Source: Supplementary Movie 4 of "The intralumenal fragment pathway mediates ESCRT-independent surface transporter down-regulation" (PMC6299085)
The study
The authors use budding yeast (Saccharomyces cerevisiae) to ask how transporter proteins of the cell surface are removed and degraded after a toxin, heat stress or cycloheximide, and whether the ESCRT protein-sorting complexes are needed. Hxt3 is a surface hexose transporter.

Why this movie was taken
It is the mutant counterpart of a wild-type heat-stress movie. The live cell is vps36∆, lacking an ESCRT-II component, and was heat stressed (37 °C for 15 min) before imaging at 30 °C. Three panels show the same field: left, Hxt3-GFP (greyscale, inverted, so dark means more signal); middle, FM4-64, a dye labelling vacuole membranes (also inverted); right, the merge, apparently GFP green, FM4-64 red, overlap yellow to orange. Images are single optical sections about 1 µm into the sample (HILO microscopy). The methods say time-lapses lasted 5 min; the file has 61 frames, but the frame interval is not stated. No clock or scale bar is visible in the frames supplied.

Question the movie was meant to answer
Where are Hxt3-GFP and the vacuole membranes in this mutant cell after heat stress, and does their arrangement change over time?

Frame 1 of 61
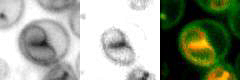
Budding yeast remove hexose transporters such as Hxt3 from the plasma membrane by endocytosis, then degrade them in the vacuole. In the classical route, ESCRT complexes sort ubiquitinated cargo into vesicles inside endosomes, which deliver it to the vacuole lumen. Without Vps36, ESCRT-II cannot do this, so cargo can reach the vacuole's limiting membrane or accumulate in aberrant class E endosomes. Other work describes a second way in: docked vacuoles press together, and when they fuse around the rim of the contact, the boundary membrane can be cut out as a fragment inside the lumen. Hxt3 is reported to reach vacuole membranes and use this route even with ESCRTs intact (PMC9584418), so its presence on the vacuole need not result from losing Vps36. The movie can test whether heat-stressed Hxt3 enters that boundary without ESCRTs.

At this moment the central cell has two large vacuoles pressed together, probably docked and unfused, since FM4-64 outlines both and marks a flat partition between them. Hxt3-GFP remains at the cell surface but also lies on the vacuole membranes, concentrating along the partition and most strongly at its cytoplasm-facing end. Two apposed membranes alone would raise both signals there, and a class E endosome wedged at that corner could explain the thick patch, so selective sorting is not yet shown. The haze over the lumens may be internal GFP or out-of-focus membrane. No fusion or internalisation can be judged from one frame.

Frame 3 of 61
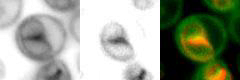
The two vacuoles remain docked but unfused: FM4-64 and Hxt3-GFP still mark a continuous partition between them, with no gap, detached membrane or fragment in either lumen. The partition tilts and then flattens again, as expected of two soft, pressurised compartments adjusting against each other, though movement of the cell within a thin optical section could do the same.

Hxt3-GFP still thickens toward the cytoplasm-facing end, and FM4-64 thickens there too. This persistence argues against an endosome merely passing by, but not against a tethered class E compartment or obliquely viewed membrane. The notch between the vacuoles on that side looks shallower, perhaps because the contact is remodelling; the softer focus makes this uncertain. The Hxt3-rich edge in the merge does not show a separate domain, because the whole cell is offset between channels. A neighbouring cell keeps a similar bar enriched in both signals, so the arrangement is not unique to this cell.

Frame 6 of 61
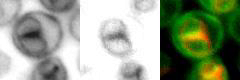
The two vacuoles are still docked and unfused: FM4-64 spans the whole contact, and neither lumen contains a detached membrane. What changes is how Hxt3-GFP is spread along the partition. The wedge at the cytoplasm-facing end gives way to a thicker bar reaching farther across the contact, most clearly in the last two frames, while FM4-64 also broadens. A small endosome held at the corner explains this less well than transporter lying along much of the boundary, though an elongated class E compartment remains possible.

This need not be new Hxt3 arriving. The cell surface and neighbouring cells also strengthen in GFP as focus returns, and a partition tilting within the section would look wider in both channels. The FM4-64-rich edge in the merge now lies sideways rather than below, as expected if the cell drifts between exposures, so it still does not define a separate membrane domain. Hxt3-GFP remains at the cell surface.

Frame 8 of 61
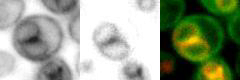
The two vacuoles stay docked and unfused. FM4-64 still runs across the contact, and neither lumen holds a detached fragment. The Hxt3-rich bar has shrunk back to a thick patch toward the cytoplasm-facing end, with a thinner tail crossing to the far side. The broader bar in my last note is therefore better read as a reversible fluctuation than as transporter progressively filling the boundary.

FM4-64 also concentrates into a shorter stretch as the partition tilts, so both signals probably follow how the paired membranes bend or cross the optical section. Hxt3 leaving the partition for degradation would not require the dye to change with it. The persistent thick end still fits a tethered class E compartment or Hxt3-rich boundary membrane.

In the merge, the FM4-64-rich fringe has switched from the cytoplasm-facing side to the opposite side, confirming that it reflects movement between exposures rather than a membrane domain. Hxt3-GFP also remains at the cell surface.

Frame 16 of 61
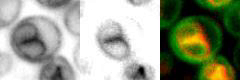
The two vacuoles hold a stable docked state: the partition stays unbroken, neither vacuole has enlarged at the other's expense, and no fragment has been released into a lumen. By the end of the interval, Hxt3-GFP lies along nearly the whole contact as a narrow, fairly even line, and FM4-64 traces the same line. At the cytoplasm-facing end this line forks into the two outer membranes, where the vacuoles part.

The thick patch I described as persistent has thinned into this line, passing through a wedge at the fork. That weakens the case for a bulky class E endosome tethered there, though a small one could remain; the patch was probably, at least in part, partition membrane seen obliquely. Hxt3 can therefore occupy the vacuole boundary without Vps36, but occupancy is not yet degradation. FM4-64 is also strong there, so doubled membrane still competes with selective enrichment. The neighbouring cell keeps its own Hxt3- and FM4-64-rich wedge.

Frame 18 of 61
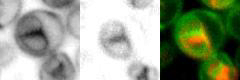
The two vacuoles remain docked and unfused, with the partition crossing the whole contact and no fragment in either lumen. Hxt3-GFP thickens again into a wedge where the vacuoles part on the cytoplasmic side, tapering across the contact and continuing along the lower vacuole's cytoplasm-facing membrane. The thinning in my last note was therefore temporary, and it counts less against a tethered class E endosome than I suggested.

Hxt3-GFP strengthens at this corner while FM4-64 fades, which might suggest local transporter enrichment. However, the dye weakens and blurs around both vacuoles, so bleaching or defocus can explain much of the mismatch. The cleft between the vacuoles also looks shallower, so membrane sloping through the section could broaden the wedge. The neighbouring cell's wedge changes shape too, without fusion visible there.

Hxt3-GFP persists at the cell surface, so this cell has not cleared its transporter, and the boundary is still holding Hxt3 rather than visibly internalising it.

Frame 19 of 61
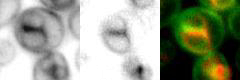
The two vacuoles remain docked and unfused, with FM4-64 spanning the whole contact and no fragment in either lumen, but Hxt3-GFP is redistributed along the boundary. Its thickest stretch now lies toward the end away from the open cytoplasm, while a thinner band continues to the cytoplasm-facing corner and down the lower vacuole's outer membrane. An endosome tethered at that corner would not by itself explain this, so membrane-borne Hxt3 in the partition looks more likely, though a mobile class E compartment remains possible.

FM4-64 is comparatively even along the contact and forks at the corner, so it does not match the Hxt3-rich end. That could reflect uneven transporter density, but the cell moves between channel exposures and a tilting partition could be sectioned differently in each. The dye outlines are crisp again, so their earlier fading was mainly defocus rather than bleaching. Hxt3-GFP also remains at the cell surface, and no internalisation is visible.

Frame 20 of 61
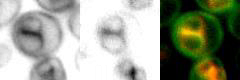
The two vacuoles remain docked and unfused, and Hxt3-GFP stays in their shared boundary. The thick stretch at the end away from the open cytoplasm has slimmed into a more even band across the contact, still bending at the cytoplasm-facing corner onto the lower vacuole's outer membrane. Because this took a single frame and no fragment appears in either lumen, the boundary has probably tilted or flexed within the section, rather than losing transporter to degradation.

FM4-64 now also darkens toward the end away from the cytoplasm, and the two signals overlap along most of the partition in the merge, where they were split before. This weakens my suggestion of uneven transporter density there: the mismatch was probably movement between exposures. The overlap places Hxt3 on or very near the docked membranes without Vps36, but doubled membrane could still account for part of its strength. Hxt3-GFP also persists at the cell surface.

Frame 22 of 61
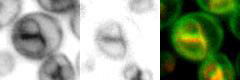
The two vacuoles remain docked and unfused, with FM4-64 crossing the whole contact and no fragment in either lumen. Their contact now looks about a tenth wider than when they first docked in view and the pair less elongated, so they may be pressing together more closely, though a different section level could look the same.

Hxt3-GFP thickens again at the end away from the open cytoplasm, then forms a heavy bar along most of the contact. The slimming in my last note therefore reversed within a frame or two, as expected of a flexing boundary rather than transporter loss.

Hxt3 also runs from the cytoplasm-facing corner down the lower vacuole's outer membrane, where FM4-64 is only modestly stronger. Along the contact, however, the dye stands out from the outer membrane at least as clearly as Hxt3 does, so two apposed membranes could account for much of the heavy bar, and enrichment there is not shown. The patch off the contact needs another explanation, such as an Hxt3-rich stretch of membrane or an attached class E compartment. The hazier lumens do not show delivery, since GFP also strengthens at the cell surface and in neighbouring cells.

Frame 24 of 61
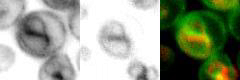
The two vacuoles remain docked and unfused, with FM4-64 crossing the contact and no fragment in either lumen, while their boundary keeps flexing. The heavy Hxt3-GFP bar slims first, then the partition tilts and thickens again toward the end away from the open cytoplasm.

Hxt3 also persists in a second patch just past the cytoplasm-facing corner, on the lower vacuole's outer membrane. Doubled membrane at the contact would not explain that patch, and FM4-64 is only modestly stronger there. It is probably an Hxt3-rich stretch of single vacuole membrane or an attached class E compartment; these frames cannot separate the two.

In the last frame Hxt3-GFP tilts along the contact while FM4-64 stays nearly flat, so the boundary, or the whole cell, moves between exposures. Comparing the two signals point by point along the contact is therefore unsafe. Hxt3 also remains at the cell surface, with no visible internalisation.

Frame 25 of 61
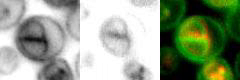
The two vacuoles remain docked and unfused, with FM4-64 crossing the whole contact and no fragment in either lumen. Their boundary has levelled, and Hxt3-GFP now forms a more even bar along most of it instead of thickening toward the end away from the open cytoplasm. Such a quick change is probably the flexible partition, or the whole cell, turning within the section; transporter sliding along the membrane is possible but not needed.

The Hxt3 patch past the cytoplasm-facing corner now joins the bar and fades along the lower vacuole's outer membrane, where it was a separate block before. That continuity slightly favours Hxt3 spread in vacuole membrane over a discrete attached class E compartment, without excluding one.

FM4-64 is now the tilted signal and GFP the flatter one, the reverse of the last frame, so the mismatch again reflects movement between exposures. Hxt3 persists at the cell surface, with no visible internalisation.

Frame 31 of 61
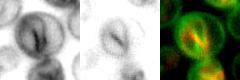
The two vacuoles have probably begun to fuse, leaving their Hxt3-rich boundary as a membrane flap or fragment inside the joined lumen. The partition first tilts gradually at its cytoplasm-facing end, then swings steeply in the last two frames. It finally lies nearly upright in Hxt3-GFP, with its upper end free in the lumen and a gap separating it from the Hxt3 patch left on the cytoplasm-facing membrane. FM4-64 also shows a short oblique line that no longer spans the vacuoles, so this is membrane. Its shallower angle fits continued swinging between exposures.

The vacuole outline does not turn with the bar, which argues against simple rotation of the pair, although a boundary tilting out of the section could still mimic a free end. The lower end may remain attached, so complete release is not established. If it detaches, Hxt3 will have entered the lumen without Vps36; degradation is not yet visible, and surface Hxt3 persists.

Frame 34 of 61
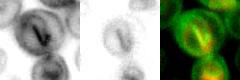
The vacuoles now look like one fused compartment with an Hxt3-rich sheet of former boundary projecting into its lumen. The sheet reaches upright in FM4-64, then its upper part drops out of the Hxt3-GFP section while very dense Hxt3 gathers at its lower end and on the cytoplasm-facing membrane. Strong GFP in the vacuole does not fall, so the sheet probably folded toward that membrane, although tilting out of the section is also possible. It then returns at similar length with its upper end still free, and FM4-64 keeps a matching line that also stops short of the far membrane inside a single outline. A free end that reappears in both channels supports fusion over a brief tilt, although the boundary could still connect outside this thin section.

The sheet has probably not been released. By the last frame its lower end bends into the Hxt3 patch on the cytoplasm-facing membrane, forming a V, so I would replace the gap in my last note with a likely hinge there. In other ESCRT-mutant yeast, a flap severed on one side and attached on the other is read as partial fusion just before a fragment forms (PMC9584418).

As the patch rounds into a dense spot, FM4-64 strengthens on the same membrane, nearly to the level of the sheet. Folded vacuole membrane would do this, and so would an attached class E compartment, which also takes up the dye. Surface Hxt3 persists, and no breakdown is visible.

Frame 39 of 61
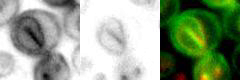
The fused vacuole still holds its Hxt3-rich sheet of former boundary inside the lumen, anchored at one end. FM4-64 traces one smooth oval with an oblique line that stops short of the far membrane. Hxt3-GFP follows the same line in every frame, so fusion now looks firmer than a passing tilt. The sheet leans over gradually, pivoting about its lower end, which stays at the vacuole's edge. It is therefore probably still hinged there, though a thin section could hide a small gap or a wider attachment.

The dense Hxt3 patch forming the other arm of the V lengthens and thins until it merges with a fairly even line around the vacuole. This suggests transporter spreading through continuous limiting membrane, or that membrane coming upright in the section, and weakens the attached class E compartment I kept open. The sheet's free end blurs last, probably by bending out of focus. The grey lumen could be out-of-focus membrane, so breakdown is not shown; surface Hxt3 persists.

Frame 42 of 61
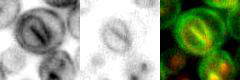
The fused vacuole keeps its Hxt3-rich sheet inside, probably still hinged to the limiting membrane. The sheet fades first at its free end, almost vanishes in Hxt3-GFP while FM4-64 also blurs, then returns at much the same length and angle. A sheet being digested would not come back, so it most likely swung out of the section and back, with defocus adding to the loss.

Its lower end again meets the cytoplasm-facing membrane, where a thick Hxt3 stretch re-forms the V. The thinning of that stretch in my last note was therefore reversible and is poor evidence that transporter had spread. A small gap at the hinge could still be hidden, so release is not established.

The lumen looks clearer as the sheet sharpens, so much of its earlier haze was probably out-of-focus membrane rather than freed GFP. The vacuole looks rounder only in the last frame, where the dye outline is noisy, so I would not read this as the vacuole relaxing after fusion. Surface Hxt3 persists.

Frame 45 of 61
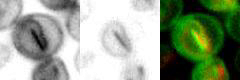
The fused vacuole still holds the Hxt3-rich sheet in its lumen, and the sheet keeps pivoting about its lower end. It steepens modestly over these frames, bringing it closer to the cytoplasm-facing membrane and narrowing the V, while its upper end stays free. FM4-64 sharpens into a straight line that also stops short of the far membrane. A drifting fragment should wander or tumble, so the fixed lower end favours a remaining attachment. Fusion has probably opened only part of the contact rim, although in one frame the dye line seems to end just short of the vacuole's edge, so a small gap or a released fragment resting there is possible.

The sheet keeps its length and strong Hxt3-GFP, so nothing suggests digestion yet. The Hxt3 patch forming the other arm shortens beside the hinge, then extends again, probably as that membrane shifts in the section. A surface patch of Hxt3 strengthens briefly and fades without a visible vesicle, so it is not evidence of endocytosis.

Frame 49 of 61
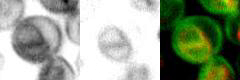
The Hxt3-rich sheet swings more freely now, but its attachment has become less certain. Its Hxt3-GFP line flattens, steepens again, then settles almost crosswise in the vacuole, quicker and more reversible than the slow pivoting before. That suits thin, flexible membrane moving in fluid lumen, though the whole cell turning in the section could add to it.

The last frame complicates my fusion reading: FM4-64 now crosses the oval almost from edge to edge, with no clear free end. The sheet may keep a wider attachment at this level, or a loose fragment may span the lumen. The vacuoles might also never have fused, with a tilted partition mimicking a free end. The smooth outline does not decide this, because the pair was already a similarly smooth oval while its partition still spanned the contact. A gap at the former hinge appears in one blurred GFP frame and then closes, so it does not show release.

Hxt3-GFP on the sheet fades within two frames while the cell surface stays distinct, probably as the sheet leaves focus; digestion is not shown.

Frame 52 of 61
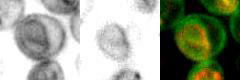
The vacuole still contains its Hxt3-rich membrane, and the sheet keeps moving rather than breaking down. Its Hxt3-GFP line blurs, almost disappears, then returns fainter, sloping toward the cytoplasm-facing membrane. Digestion would not reverse this way; the sheet more likely swung or flexed out of the section and partly back. FM4-64 blurs over most of the oval at the same time and stays distinct mainly along the cytoplasm-facing membrane, so defocus contributes too.

The returning line again meets the cytoplasm-facing membrane and fades before the far side, which fits a sheet still hinged there. However, FM4-64 shows no clear matching line at the end, so neither the hinge nor a free end is confirmed. The edge-to-edge dye line in my last note was not sustained, but it was lost to blur, so this does not restore the case for a free end.

A dense Hxt3 spot appears near the hinge and is lost within two frames, too briefly to identify an endosome. Surface Hxt3 persists, and the hazy lumen does not show released GFP.

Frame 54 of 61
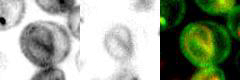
The Hxt3-rich sheet swings back into view inside the vacuole, still intact and probably still hinged to the cytoplasm-facing membrane. Hxt3-GFP darkens from a faint streak to a strong oblique line that steepens, and FM4-64 regains a matching line. That pairing supplies the dye evidence missing from my last note and confirms that the earlier fading was loss from the section, not digestion.

The sheet joins a thick Hxt3 stretch where it meets that membrane, re-forming the V, and in GFP it fades before the far side. The FM4-64 line, however, thins close to the opposite edge, so a free end is not clear. A docked partition, or wider attachment, remains possible alongside a flap in a fused lumen.

A very dense Hxt3 spot drifts into view in a neighbouring cell, and FM4-64 marks it too. That pairing suits a class E endosome, since vps36∆ cells are known to form large cargo-rich puncta that take up the dye beside their vacuoles (PMC9584418). Surface Hxt3 persists here.

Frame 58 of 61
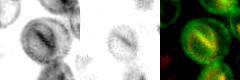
The Hxt3-rich sheet persists inside the vacuole, but its far end no longer looks reliably free. After one blurred frame, Hxt3-GFP sharpens into a narrow line, then curves at its upper end toward the far limiting membrane, before appearing shorter and straighter again. FM4-64 follows the sheet and reaches close to both sides of the oval. A flexible sheet attached more widely than at one hinge would fit, as would a fragment spanning the lumen. I treated the earlier free end as too firm a sign of fusion; a docked partition passing in and out of the section remains plausible, and the smooth outline, already present while the partition spanned, does not exclude it.

The two signals largely coincide in the last merges, so Hxt3 is on or very near this membrane without Vps36. Hxt3 along the adjoining cytoplasm-facing membrane peaks during the blur and then weakens, probably through refocusing. The sheet shows no lasting loss of Hxt3-GFP, so neither release nor digestion is established, and surface Hxt3 remains.

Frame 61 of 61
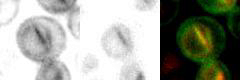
The Hxt3-rich sheet ends the movie intact and still mobile inside the vacuole. Its Hxt3-GFP line flattens and curves, then steepens sharply, while FM4-64 first lies much flatter and crosses nearly the whole oval before steepening to match it. Because the cell around it does not turn in step, a flexible sheet again looks somewhat likelier than a rigid partition between docked vacuoles. The dye line still reaches close to the far membrane, however, so no free end is visible and fusion remains likely rather than proven.

In the last two frames, the sheet's lower end in GFP fades short of the cytoplasm-facing membrane, but FM4-64 still reaches close to it, so a hinge may remain and release is not established. GFP weakens at the cell surface too, so its fading does not show digestion.

Overall, Hxt3 occupies mobile vacuole membrane without Vps36, and the arrangement changes from a spanning partition to what is probably an internal sheet. This is compatible with ESCRT-independent internalisation during fusion, but the movie shows no completed degradation, and some Hxt3 remains at the surface.

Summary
Yeast normally use ESCRT complexes to sort surface transporters into endosomal vesicles bound for the vacuole lumen. Docked vacuoles offer another route, reported for Hxt3 even when ESCRTs are intact (PMC9584418): fusion around their contact rim can leave the boundary membrane inside. In this vps36∆ cell, Hxt3-GFP lies at the cell surface, on vacuole membranes and strongly along the boundary between two docked vacuoles. From frames 1 to 25, that boundary spans the contact while flexing, and its GFP thickens and thins reversibly; from about frame 18 the contact widens slightly and the pair becomes less elongated. The boundary then tilts and, between frames 30 and 32, swings to upright within about two frames. By frames 31–45 an Hxt3-rich sheet projects into one vacuole outline with its upper end clear of the far membrane, probably after fusion. The sheet pivots, leaves the section and returns, still present at frame 61. From frame 49 on, whenever the dye line is clear, it again reaches or nearly reaches the far membrane, so fusion is likely but unproven. The frame interval is unknown, and the paper's other movies hold different numbers of distinct frames, so these steps are not converted to minutes.

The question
The movie answers the question partly. Location is fairly clear: Hxt3-GFP overlaps FM4-64 along the vacuole boundary without Vps36, while some remains at the surface (frames 1, 20, 25, 45, 61). Selective enrichment is not settled. The boundary contains two membranes, and whether Hxt3 exceeds the dye there depends on how background is treated. The arrangement does change, from a spanning partition (frames 1–25) to an oblique line with one end free (frames 31–45), then to an oblique line that nearly spans again (frames 55–61). The authors describe this as vacuole fusion forming an Hxt3-bearing intralumenal fragment. The frames fit the start of that process, but a tilted partition or retained hinge is not excluded. Neither release nor degradation is shown: the GFP dimming at frame 61 also affects the cell surface.

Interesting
First, the sheet pivots for about 30 frames, apparently about one end, and stays extended. Other ESCRT-mutant yeast show similar flaps, read as partial fusion just before a fragment forms (PMC9584418). In the paper's wild-type cycloheximide movie, by contrast, the boundary curls into compact bodies in the lumen. Fusion here may have opened only part of the rim, leaving a hinge that delays release. I am moderately sure it pivots, but less sure of the hinge, and treatment and timing differ between movies. Fast three-dimensional imaging with a luminal dye would test for joined lumens and attachment.

Second, an Hxt3-rich patch recurs on the cytoplasm-facing membrane beside the boundary, where doubled vacuole membrane would not explain it. FM4-64 marks it when it is densest (frames 32–34), so it could be folded vacuole membrane, a contact with another organelle or a class E endosome, which also takes up the dye. Wild-type cells in the companion movies have dense Hxt3- and dye-rich bodies beside their vacuoles too, so losing ESCRTs may not be needed. I am fairly sure it recurs, but not what it is. Endosomal and nucleus–vacuole junction markers, with photobleaching, could separate these.

Third, the vacuole rounds in two steps that do not match the swing. Its length-to-width ratio falls from about 1.42 (frames 1–17) to 1.33 (frames 18–30), stays at 1.33 while the sheet swings (frames 31–48), then reaches about 1.23 (frames 55–61), with nearly constant area in the section. The first step may be the docked vacuoles pressing closer before fusion, and the unchanged shape at the swing suggests little outer membrane was lost then. Confidence is low, since a different section could look rounder. Measuring volume and surface area in wild-type, vps36∆ and fusion-blocked cells would test it.

